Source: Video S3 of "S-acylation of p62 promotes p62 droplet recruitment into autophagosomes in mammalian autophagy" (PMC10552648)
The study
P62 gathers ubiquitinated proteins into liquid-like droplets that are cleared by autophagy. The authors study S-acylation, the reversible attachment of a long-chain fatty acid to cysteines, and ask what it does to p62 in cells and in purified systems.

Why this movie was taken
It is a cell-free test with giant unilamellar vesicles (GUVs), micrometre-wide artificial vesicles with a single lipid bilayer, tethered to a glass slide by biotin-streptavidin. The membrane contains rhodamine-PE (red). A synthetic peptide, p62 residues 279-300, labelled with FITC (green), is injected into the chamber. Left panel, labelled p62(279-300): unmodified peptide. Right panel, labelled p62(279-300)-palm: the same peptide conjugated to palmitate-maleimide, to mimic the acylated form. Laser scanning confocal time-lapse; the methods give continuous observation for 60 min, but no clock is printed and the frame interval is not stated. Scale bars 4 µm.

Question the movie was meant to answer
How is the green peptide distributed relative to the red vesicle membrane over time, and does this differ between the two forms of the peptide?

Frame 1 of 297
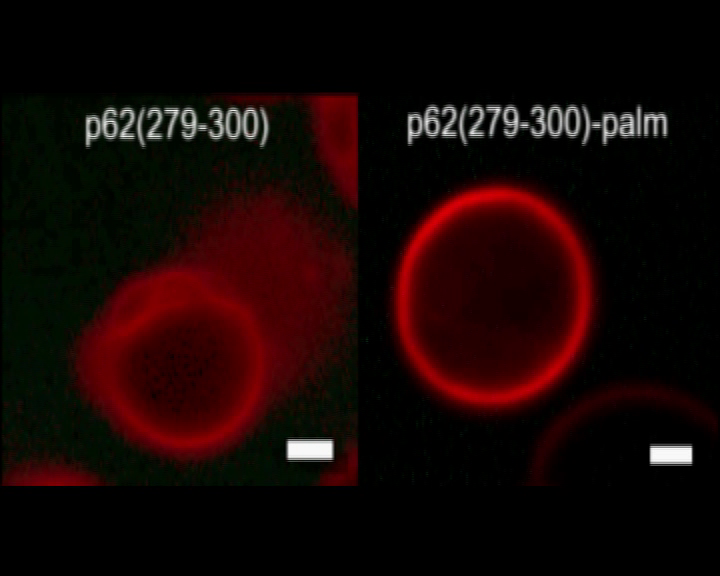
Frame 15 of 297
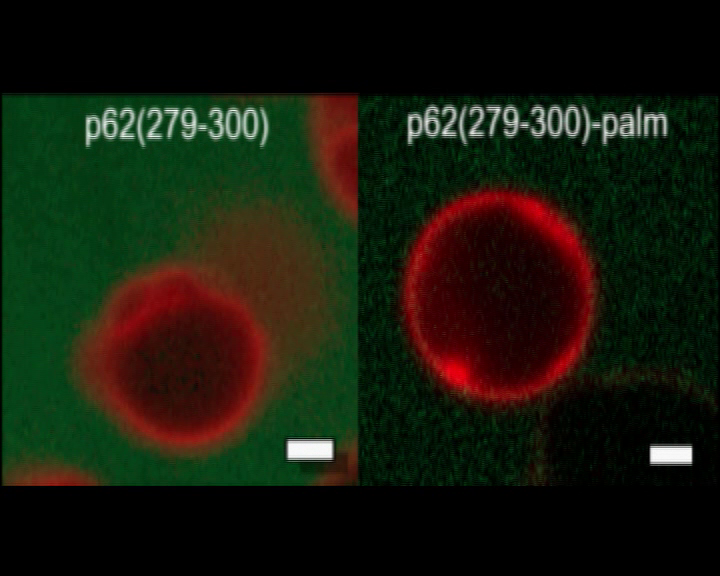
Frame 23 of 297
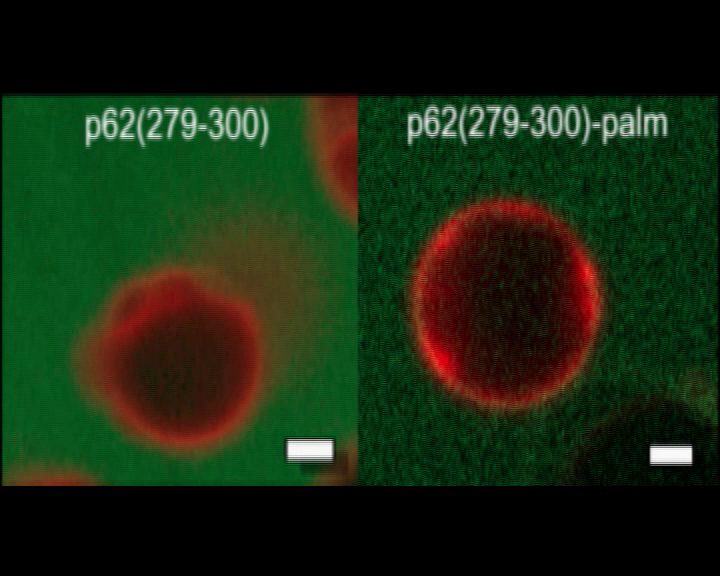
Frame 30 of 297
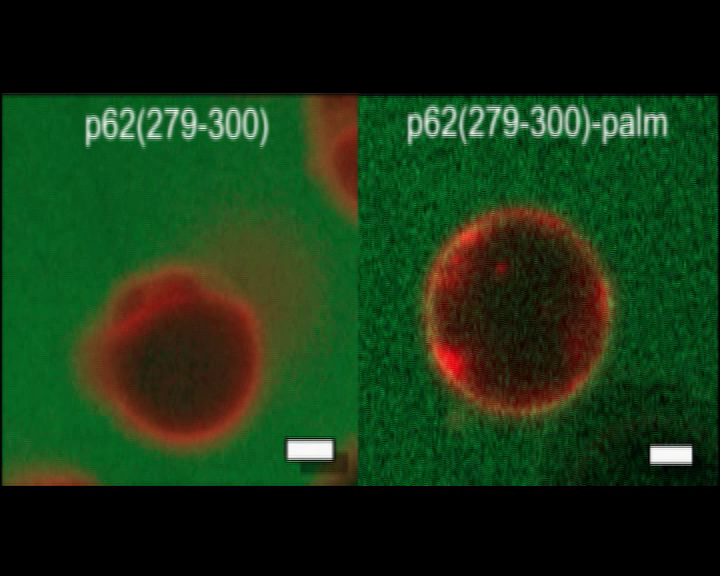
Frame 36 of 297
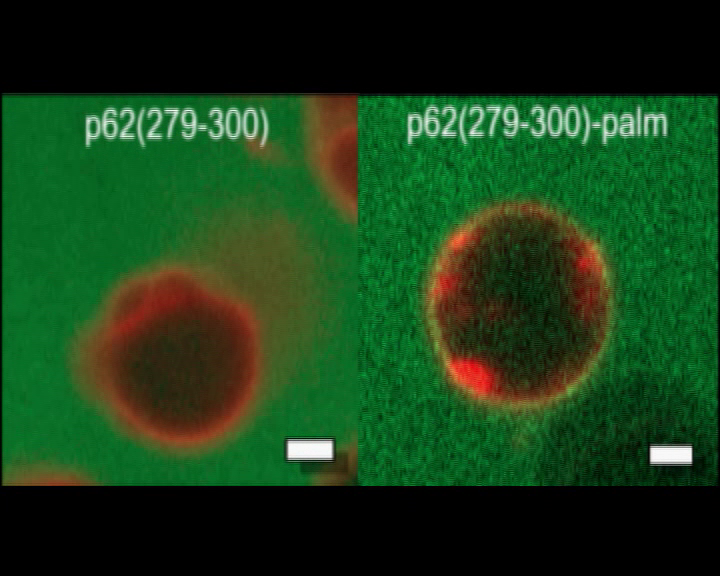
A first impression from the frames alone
Rhodamine-rich membrane leaves the rim and becomes separate bodies inside, as if a hidden inner lamella peels off and vesiculates. Seen: at frame 1 the vesicle has a thick, even rhodamine rim and an apparently empty lumen. From frame 9, patches form on the rim. From frame 30, mobile rhodamine spots appear inside. By about frames 129-170 the upper rim is thin, and rounded bodies fill a crescent along the inner face. The bodies carry no obvious FITC although the outer rim does, and earlier measurement found total rhodamine in the slice changed little while the cleared rim lost more than half. Inference: the frame 1 rim may have been two or more apposed bilayers, with an inner one detaching and breaking into small vesicles. Peptide arriving outside would then not label it. This explains the thinning rim, the conserved rhodamine and the absence of FITC better than pre-existing vesicles drifting into focus. The first patches precede detectable binding, so buffer or osmotic change on injection is at least as likely a trigger as the peptide. If correct, the vesicle was not unilamellar at the start, which affects any rim-normalised binding measure.

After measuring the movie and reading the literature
Vesicle's hidden inner membrane seems to peel away
One of four artificial vesicles filmed for a peptide-binding test probably had more than one membrane layer: red lipid left its rim, which fell to half brightness or less, and collected as moving bodies inside, while the peptide-coated outer surface stayed continuous.

What would decide this is missing: there is no lamella count, z-stack or buffer-only injection, and the event is seen in one of four main vesicles in Videos S3 and S4.

In that vesicle the first reader's description holds. The rhodamine rim is even at frame 1 and no spots are detected inside. By frames 4-6 the upper right rim dents and brightens. Patches form and move along the rim, and from about frame 27 mobile bodies appear in the lumen. With no selection of arcs, 25 of 36 rim arcs fall to half or less of their starting level. At frames 44-60, 17 arcs lie at 0.49-0.59, separated by a gap from arcs that still carry patches.

Green tells which membrane moved. FITC is continuous and about as bright on cleared as on partly cleared rim. Isolated bodies about 2 micrometres wide are slightly darker green than the lumen around them, and 0 of 476 spot-frames come a quarter of the way to bath level, while aggregates outside are bright. Buds from the peptide-exposed bilayer should usually carry bath fluid or peptide, as osmotic buds do (PMC10859933). I therefore infer, at about 0.65, that a sheltered inner lamella came off and broke up. Agarose swelling, used here, is measured to yield many multilamellar vesicles (PMC7075891).

Several measurements go against a clean version. The rim had already dropped smoothly to about 0.65 before the local falls, and rhodamine inside did not rise to match. The low level drifts from 0.5 to 0.4, so one two-to-one step is not shown. Slice area dips 6% by frame 36 before recovering, which a budding outer membrane could explain. FITC is 8-14% lower over patches at frames 60-75, which phase separation could explain. Spot counts alone are not specific, since control vesicles with nested membranes also score.

The cause is untested. Denting begins with bath FITC at about 2% of maximum, and rim binding becomes clear only later and unevenly, which suggests injection rather than bound peptide.

The paper calls the vesicles unilamellar and does not discuss the event in the passages read, although Fig. S6F shows it. For this vesicle, the merge exaggerates recruitment, because red falls while green is added. The movie's qualitative contrast stands: in late frames palmitoylated peptide exceeds bath level on this rim, and no green rim is visible on the S3 left vesicle. This is a technical caveat, not new p62 biology.

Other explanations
(a) Inward budding of a single outer bilayer, as under osmotic stress in PMC10859933: about 0.13. For: spots arise after injection; slice area dips 6% by frame 36. Against: 0 of 476 spot-frames show bath-like green, although spots about 2 um wide should show it; area recovers to 0.98-1.00 while bodies remain. Buds sealed before FITC rose would escape the test.
(b) Lipid phase separation within one bilayer (DPPC with 50 mol% cholesterol): about 0.10. For: bright mobile patches, dim remainder, and FITC slightly lower over patches (140.5 vs 148 at frames 45-55; 143 vs 155-166, 8-14% lower, at 60-75). Against: patches are thick and free bodies leave them. The similar small green deficit on bodies may be colour encoding.
(c) Bodies drifting in from other planes plus rim bleaching: about 0.09. For: smooth early loss without inner gain; one plane only. Against: patches arise on the rim, later falls are local, the slice stays near the same size, and the rims of the other 3 vesicles do not fade (their settings may differ).
(d) Display or focus artefact: about 0.03. It can distort levels, not create moving bodies.

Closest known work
Nearest: PMC7075891 (opened). Rim intensity shows agarose-gel and gentle hydration give significant numbers of bilamellar and multilamellar vesicles. Same: preparation type, intensity logic. Left as new: a filmed vesicle in which an inner layer apparently comes off after injection; no such film in the passages read.
PMC10859933 (opened): osmotic steps give inward buds and free daughter vesicles. Differs: they enclose bath fluid and the mother shrinks.
PMC3705284 (opened): melittin, bright surface particles then liposome shrinkage. Differs: the liposome shrinks.
PMC12383913 (opened): C16-bearing peptide and analogues, dense spots on GUVs and bursting. Differs: no inner-layer loss in passages read.
PMC6081385, PMC7441142, PMC11267425: search abstracts only, on inward nanotubes, calcium-induced inner vesicles, and a vesicle with single- and double-bilayer segments.

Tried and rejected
Counting layers from intensity modes: histograms were broad and drifted, and the low level moves from 0.5 to 0.4, so layer number was not assigned. The 21-arc median was dropped as proof, because arcs were selected by low ratio; replaced by all 36 arcs. Neighbour vesicle as a one-bilayer reference: its level changes with focus and contacts. Bleaching correction: cleared-rim decay differs between arcs, 0.0002-0.0023 per frame. S3 left ellipse fit failed in the first 20 frames; replaced by a direct lower-rim peak. Radial offset of patch versus clear rim did not separate inner from outer position. Raw spot counts are not specific to this vesicle.

